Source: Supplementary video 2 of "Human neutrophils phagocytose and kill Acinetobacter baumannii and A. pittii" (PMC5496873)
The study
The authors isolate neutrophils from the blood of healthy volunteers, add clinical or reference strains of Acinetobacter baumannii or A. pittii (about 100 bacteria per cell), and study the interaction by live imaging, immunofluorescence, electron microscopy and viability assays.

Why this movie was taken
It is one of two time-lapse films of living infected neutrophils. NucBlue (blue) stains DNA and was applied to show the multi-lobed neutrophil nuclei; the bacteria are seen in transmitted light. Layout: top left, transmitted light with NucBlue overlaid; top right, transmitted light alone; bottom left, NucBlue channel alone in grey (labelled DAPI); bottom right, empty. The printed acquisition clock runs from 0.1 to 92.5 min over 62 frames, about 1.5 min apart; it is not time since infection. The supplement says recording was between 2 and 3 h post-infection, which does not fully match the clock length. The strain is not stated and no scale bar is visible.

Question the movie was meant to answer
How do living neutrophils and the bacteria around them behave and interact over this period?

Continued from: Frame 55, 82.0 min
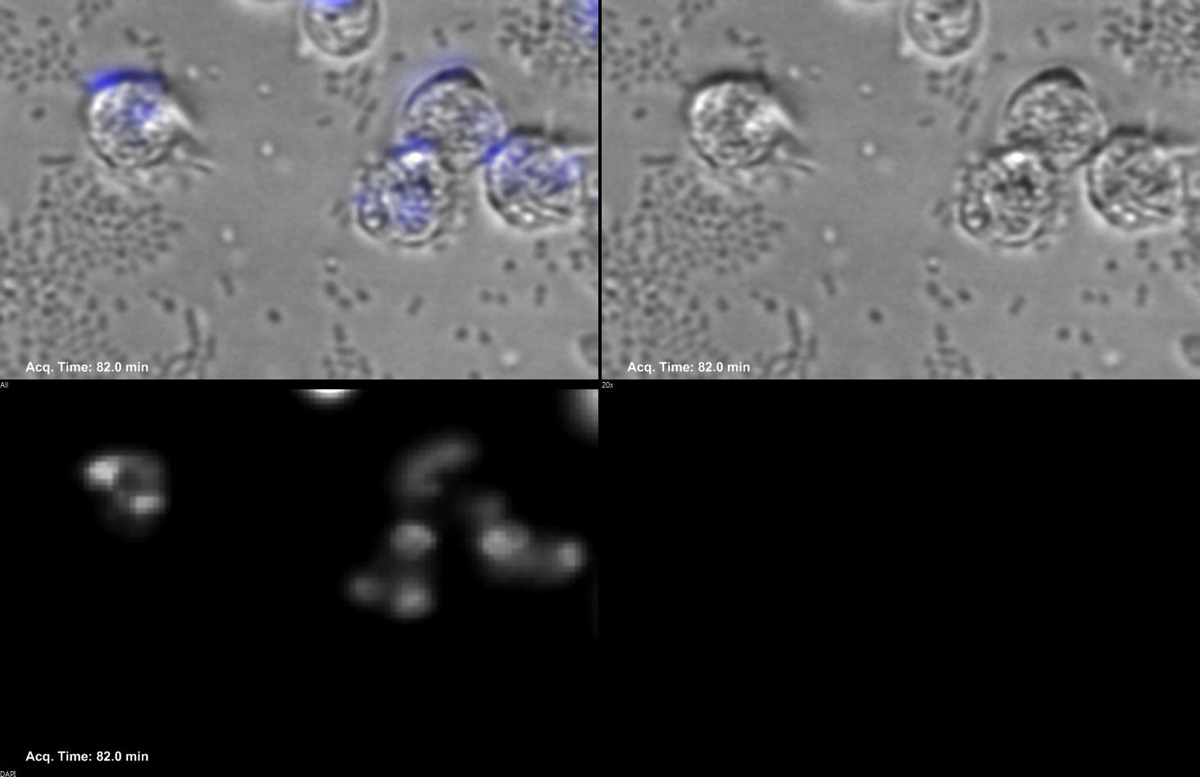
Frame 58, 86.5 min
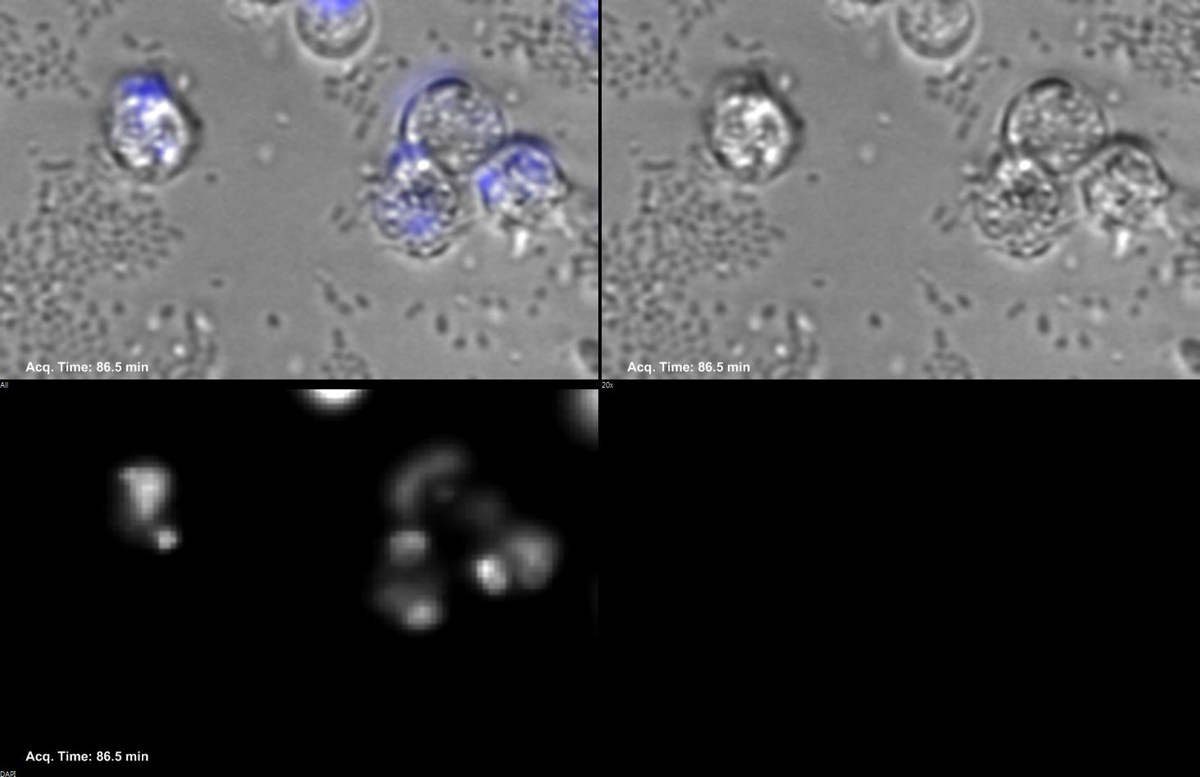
The neutrophils shorten and re-extend within about 1.5 min, and contraction dominates by the end. The left cell changes course again: it rounds up and shifts about a quarter of a cell width toward the trio by 83.5 min, loses its strands, sends a ruffled process the same way at 85.0 min and withdraws it by 86.5 min. The strands I called retraction fibres may therefore have been new protrusions. Its looped nucleus packs into one mass with a small lobe on that side, and the rods it left stay put.

The middle right cell rounds, spreads up against the newcomer at 85.0 min, then contracts into a smaller, angular body with refractile spikes at its lower edge, probably retracting adhesions or blebs. Its lobes are drawn close together, and one looks brighter, perhaps from overlap or focus rather than condensation.

The lower cell reabsorbs its lobe-bearing bulge, which fits a bleb or a brief protrusion. The newcomer rounds with its nucleus curved along its margin. There is still no NET-like spread.

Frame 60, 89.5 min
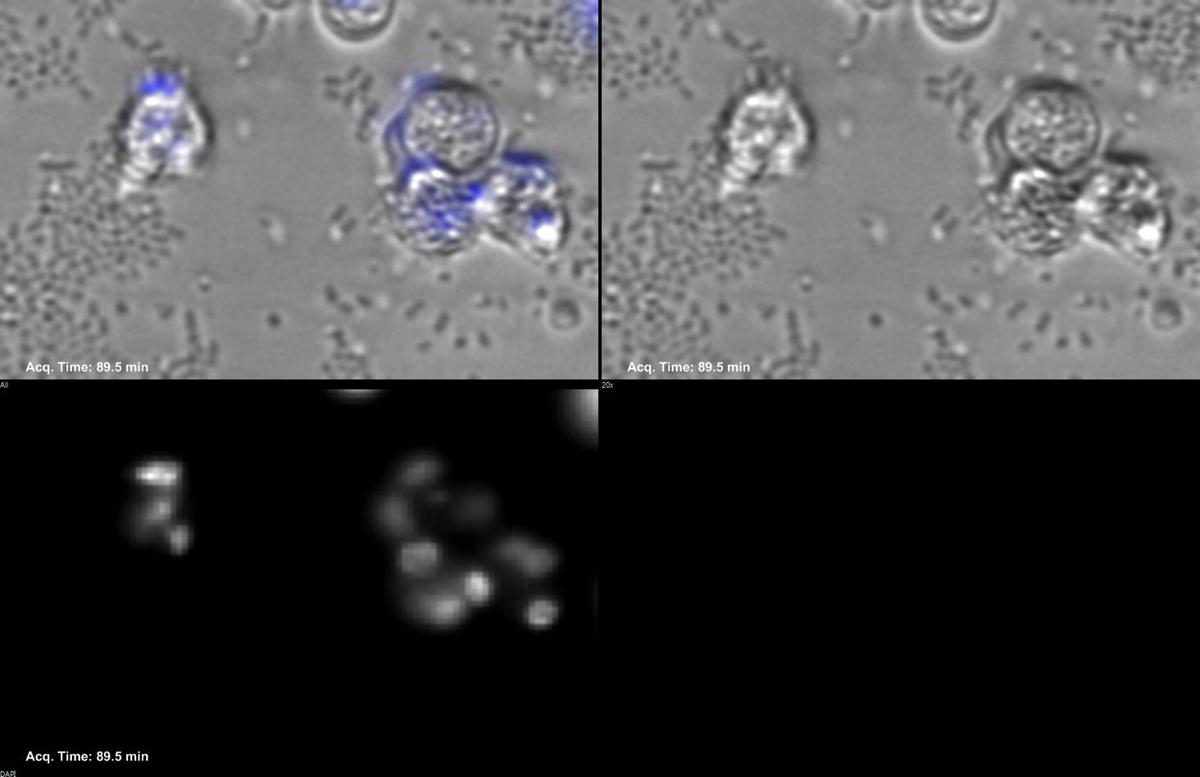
The neutrophils swing back from contraction to spreading and pulling. The left cell first sends a narrow process toward its bacterial group at 88.0 min, then broadens it into a ruffled edge touching the nearest rods by 89.5 min, while its body sits slightly further away. Its packed nucleus draws out, with the brightest mass at the opposite margin and dimmer lobes behind it, as expected of flexible links under uneven tension. Most rods remain outside.

The middle right cell throws out a pointed, refractile process by 88.0 min, then fills it into a wedge that one nuclear lobe enters. The lower cell shifts toward it, closing the gap between them. A bright lobe now lies at a refractile contact there, so which cell owns it is unclear; it dimmed at 88.0 min, arguing against lasting condensation.

The newcomer's curved nucleus separates into lobes along a thin rim beside its rounded body, perhaps displaced by granular contents. Its chromatin stays confined, without NET-like spread.

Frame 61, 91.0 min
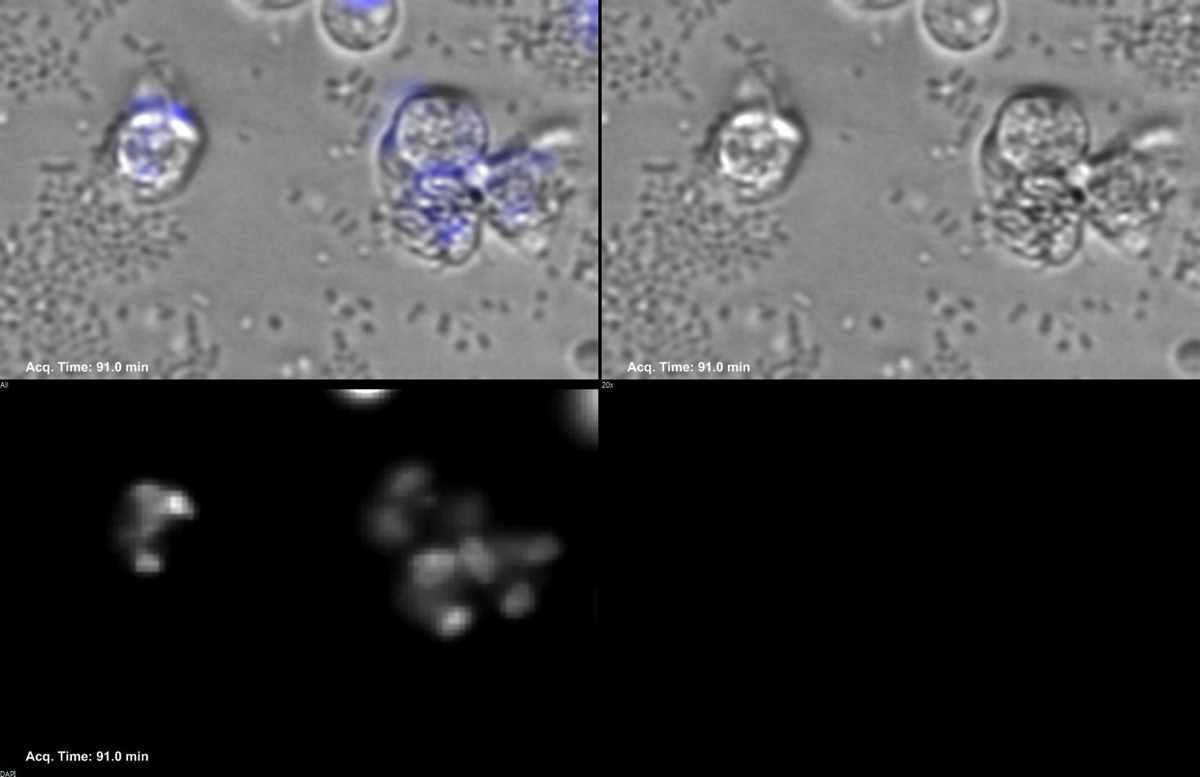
The left neutrophil rocks back toward its bacterial group. Its body shifts only about a sixth of a cell width toward the rods as it rounds up at their border, within the range of its earlier back-and-forth, so this is not yet a committed advance. A tapered process remains on the opposite side, probably a trailing tail still attached to the substrate. Its nucleus refolds from a bar with trailing lobes into an open C, with one lobe now near the bacteria. Some rods at the border may be covered, but most are outside and uptake remains unproven.

The middle right cell loses its wedge and extends a refractile process away from the trio, while its lower lobe moves inward. The bright lobe at its contact with the lower cell dims and lengthens toward this cell's other lobe, so it may belong here, and focus or overlap explains its brightness better than condensation.

The lower cell bulges at its free edge and a lobe enters the bulge. The smooth, NucBlue-bright cell shifts slightly further into view at its usual place on the field's edge. No NET-like spread appears.

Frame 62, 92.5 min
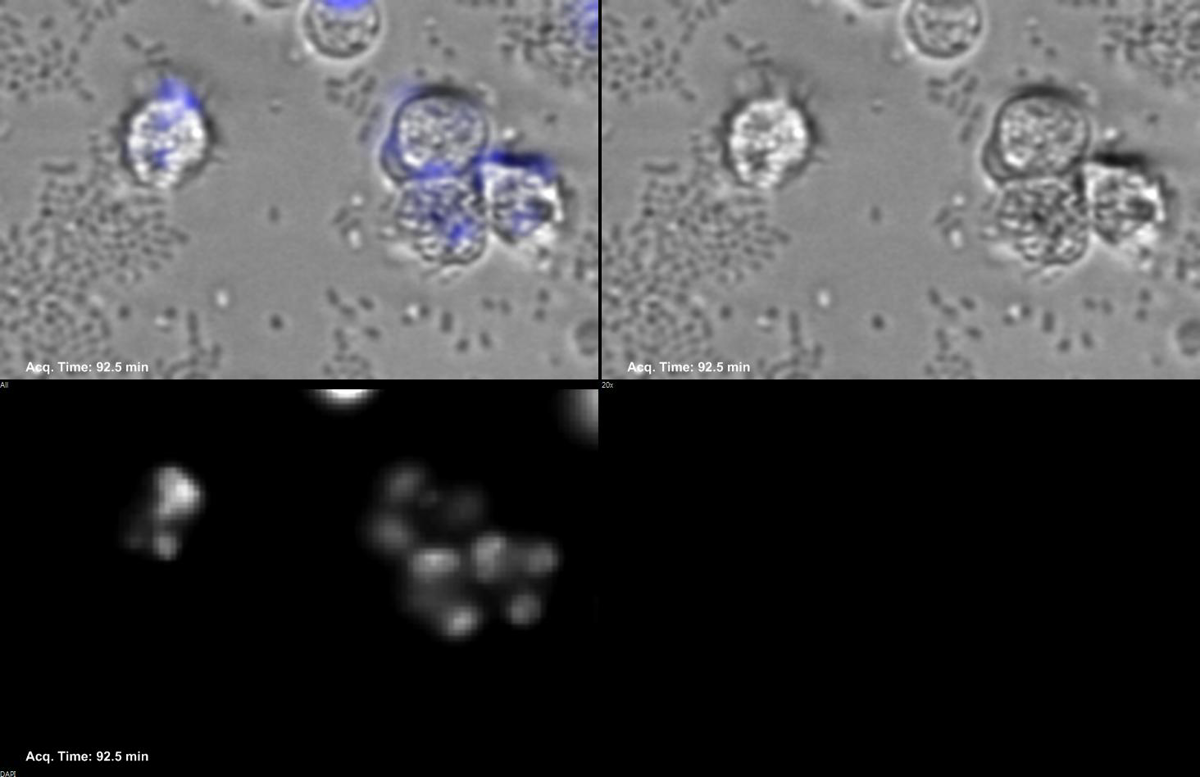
The left neutrophil rocks away from its bacterial group again, undoing the small shift of the last 1.5 min. It moves slightly toward its tapered process as that shortens, and its largest NucBlue mass moves into the process's base, leaving a small lobe nearer the bacteria. Cortical contraction toward a still-attached tail could do this. Short fringes now surround the cell, and the rods it touched remain outside.

The middle right cell withdraws its refractile process and compacts into a wedge. The disputed contact lobe moves with it as a clear boundary opens against the lower cell, supporting its ownership. The lower cell reabsorbs its bulge and shows fine processes at its free edge. The newcomer barely changes, still sitting where the cluster of about ten rods disappeared, so their uptake remains likely but unproven.

The film ends with these neutrophils motile, their chromatin confined and no NETs visible. Dense bacterial patches stand where I first described a loose group: rods visible in the part of it away from the cell roughly doubled, from about 24 to 46. Growth by division therefore outpaced any removal here, although neutrophils elsewhere in the field did cover rods that never returned.

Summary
Neutrophils crawl and probe by pushing out probably actin-driven fronts, then contracting to bring up the body and nucleus. Here most fronts were short-lived. After looking rounded at 0.1 min, three cells were active by 6.1 min. The lower cell and a newcomer travelled furthest and were touching by 31.8 min; the middle right cell first joined them near 55.8 min. This trio separated and rejoined repeatedly, and its members were still clustered at 92.5 min. The left cell stayed near its bacterial group, edging over it and withdrawing. Two groups of rods disappeared under neutrophil sheets: four dividing rods under a sheet from outside the field (11 to 23 min), and about ten under the newcomer (58.8 to 66.3 min). Segmented nuclei bent, spread and entered protrusions, but their chromatin stayed confined. Of two round bodies with compact NucBlue, one left the field by 42 min and the other stayed at its edge from 34.8 min. Meanwhile the Acinetobacter multiplied in place: an isolated pair became four rods by 9.1 min and about eight by 54.3 min, and visible rods in part of the left cell's group roughly doubled over the film.

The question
The movie answers partly. It clearly shows that the tracked neutrophils stay motile, touch bacteria and repeatedly form and lose contacts with each other (33.3, 57.3, 77.5 and 92.5 min), without visible NET release. Covering rods has two outcomes. The middle right cell's sweeps over a curved chain at 46.8 and 52.8 min each left it visible by 48.3 and 54.3 min. In contrast, the four rods under the outside cell's sheet were gone when it drew back, and the newcomer's cluster never reappeared, which fits the supplement's description of active phagocytosis. Internalisation and killing are still not shown, because granules resemble ingested rods and the newcomer still sat on that spot at the end. The bacterial patches also grew, so these cells did not clear the field. The absence of NETs holds only for this window; another film of the study shows NETs after 4 h with a named strain. The companion film of untreated neutrophils shows mostly round cells, some with long thin processes, but at lower magnification and without bacteria to follow, so with few cells and an unstated strain the behaviour cannot be attributed to Acinetobacter.

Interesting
First, bacteria multiply beside a motile neutrophil while rods elsewhere vanish under others. Poor opsonisation, capsule or impaired phagocytosis could spare them; in other work neutrophils took up A. baumannii less than Pseudomonas (PMC5808340). I am sure of the division, because the colonies grow as connected groups, but not of why the cells left them. Fluorescent bacteria with inside/outside staining, with and without serum opsonins, plus counts in neutrophil-free wells, would separate growth from uptake.

Second, three neutrophils cluster, and one of them covers a whole rod cluster there. This could reflect attraction by LTB4, which organises neutrophil swarms in other work (PMC7372224), attraction to bacteria, cell adhesion, or chance crowding. The gathering is clear, its cause is a guess, and three cells are too few to call swarming. Tracking many cells with LTB4-receptor or integrin blockade, with and without bacteria, would test it.

Third, nuclear lobes separate and regroup within minutes, sometimes entering protrusions. Flexible chromatin links could let cells change direction without relocating a rigid nucleus. I am confident of the rearrangement, less so of lobe positions and ownership at contacts, because the NucBlue image is offset by about a sixth of a cell width, and less so of function. Confocal imaging with membrane and lamin labels, plus myosin inhibition, would help.

